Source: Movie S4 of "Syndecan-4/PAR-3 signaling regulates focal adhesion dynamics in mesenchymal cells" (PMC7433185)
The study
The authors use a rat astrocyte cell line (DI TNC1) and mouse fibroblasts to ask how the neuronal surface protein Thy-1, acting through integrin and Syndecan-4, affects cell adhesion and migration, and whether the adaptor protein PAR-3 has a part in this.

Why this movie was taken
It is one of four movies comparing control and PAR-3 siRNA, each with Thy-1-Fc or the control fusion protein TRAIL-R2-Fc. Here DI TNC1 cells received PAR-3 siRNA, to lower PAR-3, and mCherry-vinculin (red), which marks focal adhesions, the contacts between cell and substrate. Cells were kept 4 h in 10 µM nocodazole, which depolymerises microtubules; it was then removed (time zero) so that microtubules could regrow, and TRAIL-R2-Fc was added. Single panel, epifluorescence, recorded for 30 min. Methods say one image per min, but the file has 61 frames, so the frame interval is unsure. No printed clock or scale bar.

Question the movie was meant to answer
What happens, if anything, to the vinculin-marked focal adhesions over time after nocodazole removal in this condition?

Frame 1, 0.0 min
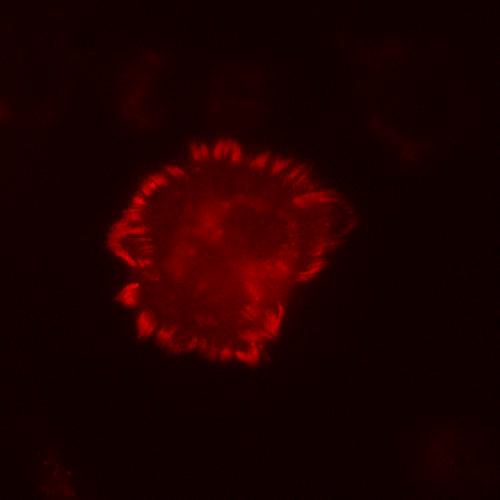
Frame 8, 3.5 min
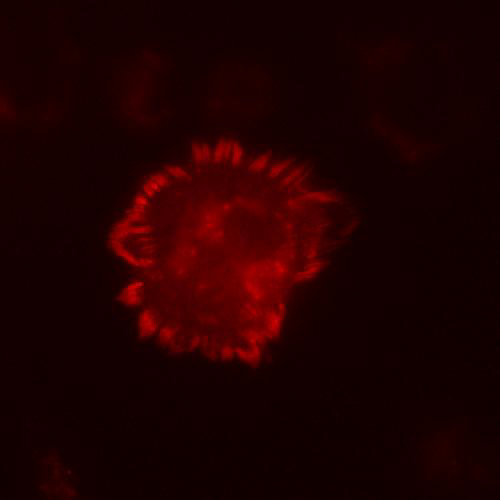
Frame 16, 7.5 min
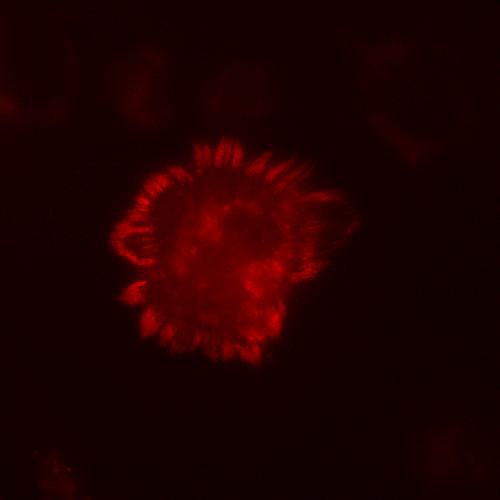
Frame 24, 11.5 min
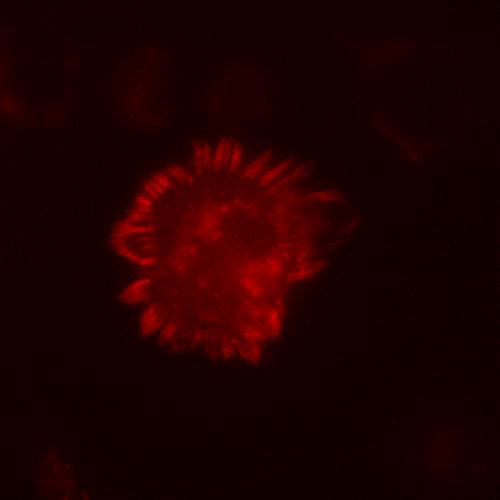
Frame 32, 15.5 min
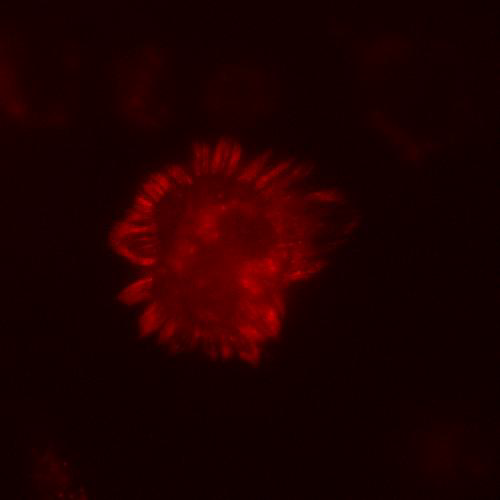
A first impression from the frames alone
Adhesions more than double in length from the inner end while their vinculin content may be roughly conserved. The movie shows outer tips nearly fixed, inner ends advancing toward the cell centre, and each plaque becoming longer and paler. My earlier measurements gave a little over twofold length and a 20-50% fall in peak signal, against about 12% for the diffuse pool. If width and profile stayed similar, total vinculin per plaque would be about constant or higher, so the cell would be redistributing or adding vinculin rather than dismantling contacts. This is the opposite of the shortening expected when regrowing microtubules relax the cell. Inward growth along actin bundles is known in other cells; linking it to nocodazole washout, lowered PAR-3 or the control protein is a guess.

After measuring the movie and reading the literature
Cell contacts stretch inward after drug washout
In one astrocyte treated to lower PAR-3, most of the contacts measured around the edge did not dissolve after the microtubule drug was removed but stretched inward to about one and a half to two times their length, with most of their vinculin kept but spread thinner, while the cell edge between them pulled back.

What cannot be tested comes first: this is one cell, with no actin, myosin or microtubule label, so neither contractility, microtubule regrowth nor a role for PAR-3 is shown.

What is seen is real. Radial vinculin plaques round the margin grow longer and paler from the inside while their outer tips hardly move. By lateral contrast against the flanks, 8 of 11 measured plaques lengthen more than 1.2-fold: 8 of 9 radial ones and neither of the two on the right lobe. Seven of nine do so at every threshold; T1 never does and T4 depends on the threshold. The median gain is about 1.5-fold by this measure and 1.95-fold by half-maximum, so 'more than double' overstates it. A fixed brightness threshold, the harshest test, lengthens only 4 of 8 usable plaques; in the others the outer part dims and the bright part moves inward. Elongation and sliding are therefore mixed.

The guess about conserved vinculin is only roughly right. Over all nine plaques lateral content ends at a median 0.82-0.93 of its start; stricter subtractions give 0.75 and 0.59. Right-lobe plaques lose about half. Diffuse signal falls 0-8%. Most vinculin stays and moves inward (centroids 8-22 px), with no proven addition. The same measure detects true collapse in S1, so it is not blind to loss.

The first reader did not mention that the margin also recedes along all nine lines tested and cell area falls 13%. That favours pulling over quiet growth, by inference.

No other movie repeats the whole pattern. In control siRNA with the same control protein 0 of 5 adhesions lengthen at the three fixed contrast levels, but vinculin is kept there too. In PAR-3 siRNA with Thy-1, 2 of 3 lengthen somewhat while sliding inward, a partial likeness. In control with Thy-1 the cell collapses. Different shapes and one cell each forbid a PAR-3 conclusion.

The source reports that disassembly was undetectable here, does not plot this condition, and describes longer adhesions only with Thy-1 without nocodazole. I found no mention of this elongation. The nearest paper already states that nocodazole makes adhesions elongate centripetally, with vinculin enriched nearest stress fibres; growth along actin bundles and contractile sliding are also known. The likeliest account is thus a known nocodazole-type effect outlasting removal. What remains new is narrow: it continues after nominal washout in one PAR-3-siRNA cell. More cells with actin and microtubule labels would decide.

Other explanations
1) Centripetal sliding with a fading outer tail, not elongation: 0.2 as sole account. For: centroids shift in 9 of 9; T4, T5, T1, C fail the fixed-threshold test; T4 keeps only its inner end at threshold 20. Against: 7 of 9 lengthen at every lateral threshold, outer ends still laterally distinct. The cell probably shows a mixture. 
2) Early slow disassembly: 0.12. For: peaks down 16-39%, stricter content medians 0.75 and 0.59, loss in R1 and R2. Against: lateral content 0.82-0.93, well above true collapse in S1. 
3) Focus, haze, bleaching or compression: 0.05. Falling peaks bias half-max length and blocks cut edges, but lateral contrast, steady kymograph fronts and a near-stable diffuse pool argue against it as the whole cause. 
4) Lowered PAR-3 blocks disassembly and so permits growth: about 0.2 as a contributing cause, not exclusive of the others. For: the paper's persistence statement. Against: S2 does not show the same whole-cell pattern; cell shapes differ; untested. 
5) Incomplete washout: part of the main account; not testable without a microtubule marker.

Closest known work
PMC4272306 (opened): nearest. States, citing earlier work, that nocodazole makes adhesions elongate centripetally with vinculin enriched at the ends nearest stress fibres, and that cells contract; same direction and same drug, but with the drug present. PMC3726642 (opened): elongation along actin bundles, driven by retrograde flow; paxillin in U2OS, no washout. PMC11217342 (opened): microtubule-driven contractile centripetal sliding, then rapid disassembly; here most vinculin stays for 30 min. PMC6435757 (opened): RhoG knockdown resists washout-induced disassembly; fixed counts, another gene. PMC7433185 (source, opened): persistence. LEFT AS NEW: only that inward elongation continues through the recording after nominal nocodazole removal, with most vinculin kept, in one PAR-3-siRNA cell.

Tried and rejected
Half-max length alone: inflated by falling peaks. Whole-ROI sums: include cell body. Half-max masks in a check (area ratio 1.34, total 1.01): mix neighbouring plaques. Fixed-threshold edges for A: cytoplasm estimate on a bright spot. Earlier seven-plaque medians (1.6 length, 0.98 content): replaced by all nine. My earlier statement that S2 shows no elongation: corrected, one adhesion reaches 1.75 while sliding. Automatic edges in late S2 and S1: unreliable where adhesions leave the axis. Rates in um/min: no scale bar. Cannot be run: FRAP, actin, myosin, microtubule, knockdown check, more cells. Searches gave no exact match.

